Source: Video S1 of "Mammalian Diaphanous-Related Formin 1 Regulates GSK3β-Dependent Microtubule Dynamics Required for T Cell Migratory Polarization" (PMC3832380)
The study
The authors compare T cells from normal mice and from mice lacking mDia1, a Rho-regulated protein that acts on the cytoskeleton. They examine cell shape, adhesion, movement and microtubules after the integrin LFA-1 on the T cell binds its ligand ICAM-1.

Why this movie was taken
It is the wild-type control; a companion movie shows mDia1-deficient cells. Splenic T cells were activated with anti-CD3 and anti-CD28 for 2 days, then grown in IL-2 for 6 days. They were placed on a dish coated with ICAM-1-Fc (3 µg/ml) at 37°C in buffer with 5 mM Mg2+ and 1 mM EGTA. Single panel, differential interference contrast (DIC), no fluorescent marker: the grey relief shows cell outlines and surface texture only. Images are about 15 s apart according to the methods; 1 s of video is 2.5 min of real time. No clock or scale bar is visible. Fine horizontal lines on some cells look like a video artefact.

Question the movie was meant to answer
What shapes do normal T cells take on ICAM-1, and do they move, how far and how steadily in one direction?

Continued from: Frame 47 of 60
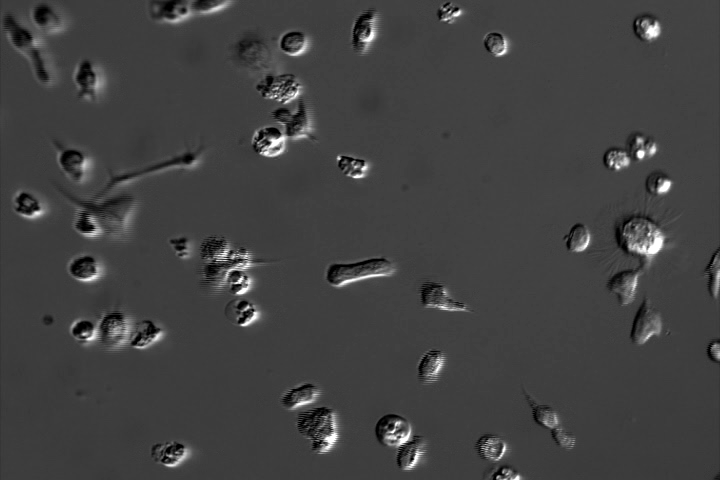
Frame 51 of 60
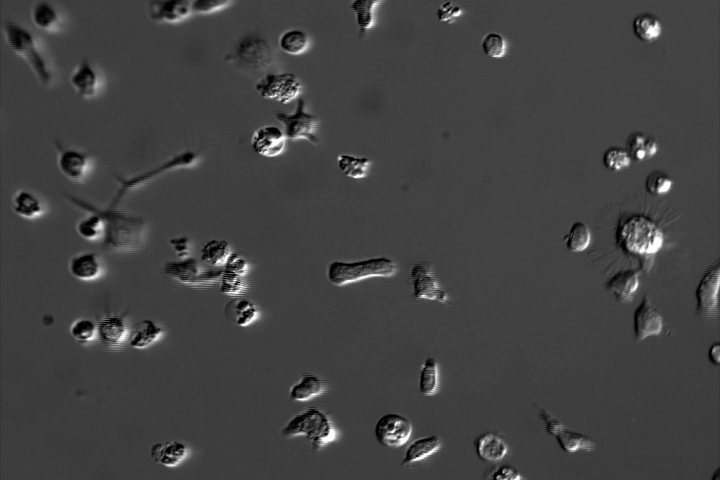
The tailed blast brings most of its rear through behind a front that is already turning. Its body flows out between the granular cells and fans beyond them, then hooks and straightens into an elongated form. The long tail that lay on the near side disappears into the gap, though its end still lies among the granular cells, which finish closer together. Rear contraction and LFA-1 release probably kept working while the cell was squeezed.

The bent blast's run slows to less than half its previous pace: its tail shortens to a stub while its front swings sideways near the elongated cell's end. The lower-field spindle, the ex-partner, turns its rounded lobe into a spreading fan as the body flows forward. Its tail tip, fixed until now, at last slides after it, so rear release and protrusion are renewed together. The larger granular cell draws its lobe into a pointed wing, still without travel.

Other cells spread without polarity. A compact blast near the lower edge flattens into a round disc with no front, and the large round granular cell beyond the bent blast carries a denser fringe of radial filaments.

The process's node now slides toward the fixed knob, lengthening its inner segment, which supports a movable junction.

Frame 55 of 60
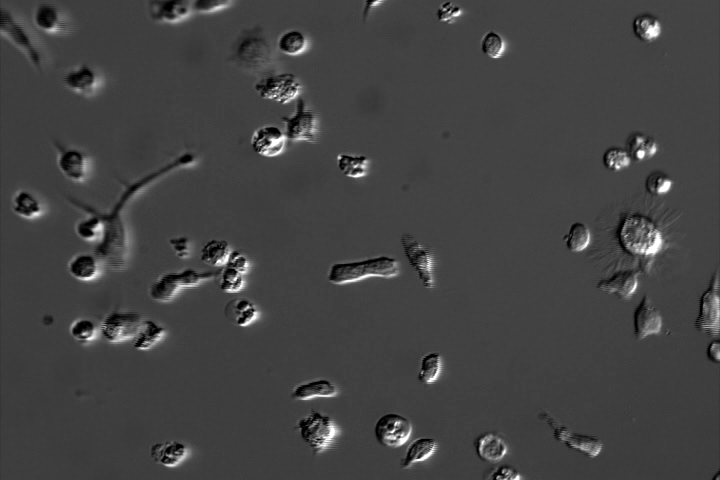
The tailed blast is again limited by rear release. Its front bends away from the granular cells and rounds into a lobe, but a thin tail still reaches back to them, perhaps held by LFA-1 or caught between the cells. The body is through the gap, but the rear has not cleared.

The bent blast instead restarts its slowed run. It rounds briefly, narrows into a spindle and extends one end past its neighbour while its rear stub slides after it, so front and rear are coordinated again. The lower-field spindle draws its fan into a blunt, compact front and advances slightly, its tail thin and beaded, its tip now following.

The larger granular cell withdraws its wing and becomes round and spiky. The once-triangular blast, confined between two granular cells for more than half the film, changes from round and spiky to flattened against one of them, so it keeps protruding without escaping. The spread cell gathers its sheet into a tapered body aligned with the long process, whose sharp kink smooths into a curve. That suggests the two are continuous and the process's shape follows the cell's reshaping.

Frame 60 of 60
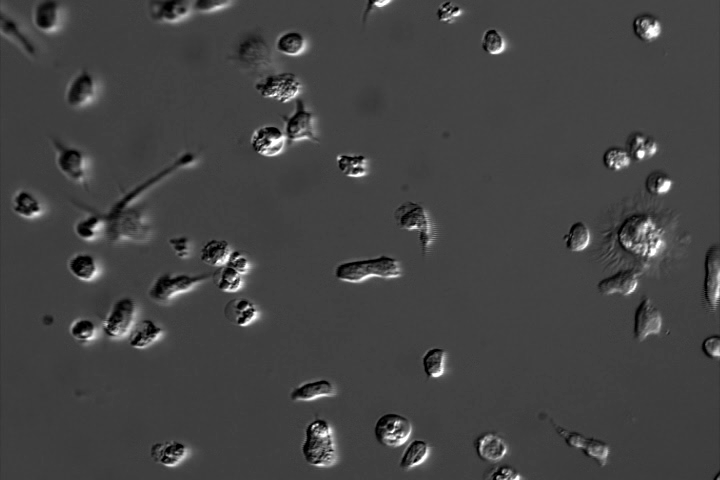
The bent blast ends the movie with another crawl-and-turn cycle. It carries its front past the elongated neighbour, shortens into a compact wedge with a narrow rear, then swells a lobe to one side while the tail still lies on the old heading. Actin protrusion has probably shifted within the front before rear contraction and LFA-1 release catch up. The tailed blast remains held: its body bunches and gains almost no ground while its tail still reaches the granular cells.

The large round granular cell now spreads in all directions. Its radial fringe thickens into a wide, ruffled halo and its dome breaks into bright granules, without any front or travel. It could be a T cell that does not polarise or another adherent cell type.

The lower-field spindle pushes a pointed corner from its front with its tail tip nearly fixed. The larger granular cell loses its spikes and elongates again. Even the neighbour I called immobile slowly draws in one end. The spread cell's body shifts beneath the long process, which straightens, though its origin remains unresolved.

Over the film, about 15 minutes if each frame is one 15-second step, these wild-type blasts polarise reversibly and crawl in runs broken by turns and stalls, while others hardly travel. What mDia1 contributes needs the mutant comparison.

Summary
On ICAM-1, wild-type T-cell blasts crawl with a broad front and narrow tail. LFA-1 probably anchors them while actin pushes the front and Rho–myosin contraction pulls the rear free; DIC shows only the resulting shape changes. Rho signalling is known to be needed for rear detachment in T cells (PMC2808253). Polarised, round and granular cells coexist at the start. Motile blasts turn by moving protrusion within the front (frames 5–14). Blasts round up, re-spread and round again within a few frames (5–20), too fast to need new gene expression. The tailed blast turns around a neighbour (frames 20–26), runs until granular cells stall it near frame 36, and squeezes between them near frame 47, yet its tail remains caught to the end. The wedge slips past two neighbours and crawls out of view near frame 36. The triangular blast runs into granular cells and is confined between two of them from about frame 22. The bent blast repeatedly splits its front, resolves it and changes course. Progress therefore seems to need one dominant front and a rear that yields, while blistered cells never travel on their own.

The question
Partly answered. Normal T cells become fans, wedges, triangles, commas and tailed spindles, alongside round, disc-like and granular forms. Many change shape, but only a few travel far. The tailed blast covers about 18 cell widths and ends 14 from its start, a fairly direct path. The wedge is as direct: about eight widths net over 11 travelled. The bent blast crawls about 16 widths but ends only four away, because its path curves round in a broad loop. The triangular blast makes three widths, then stops. The elongated neighbour scarcely moves despite its polarised shape. Without a scale bar, and because each frame contains two successive moments, speed in real units is uncertain; 60 frames span about 15 minutes only if each frame is one 15-second step. In the companion mutant film most cells also stay near their starting points while a few travel, but I did not quantify it. In another study, mDia1-deficient T cells moved normally on flat ICAM-1 and were impaired in lymph nodes and collagen (PMC11486666), so mDia1's role cannot be read from this film.

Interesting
1. The large round granular cell has a sparse radial fringe from the start. It grows from about frame 40 and widens sharply into a halo in the last eight frames. It may be symmetric spreading without polarity, or another cell type such as a macrophage. The change is certain, its meaning is not. Lineage markers with live actin labelling would test it.

2. The long process shortens by about 40% between frames 1 and 60 while its knob stays fixed and the spread cell comes closer. The process may reel the cell in, or merely shorten as the cell crawls. Confidence is moderate. Membrane and actin labels would show continuity; laser cutting would test for tension.

3. The tailed blast's former partner keeps one end fixed from frame 1 to about 46 while its other end repeatedly spreads and shrinks. From frame 47 to 53 that tip slides more than a cell width and the cell advances. Rear LFA-1 release may limit its travel, although a weak front could too. Confidence is moderate. Imaging LFA-1 at the tip, or lowering ICAM-1 density, would separate these.

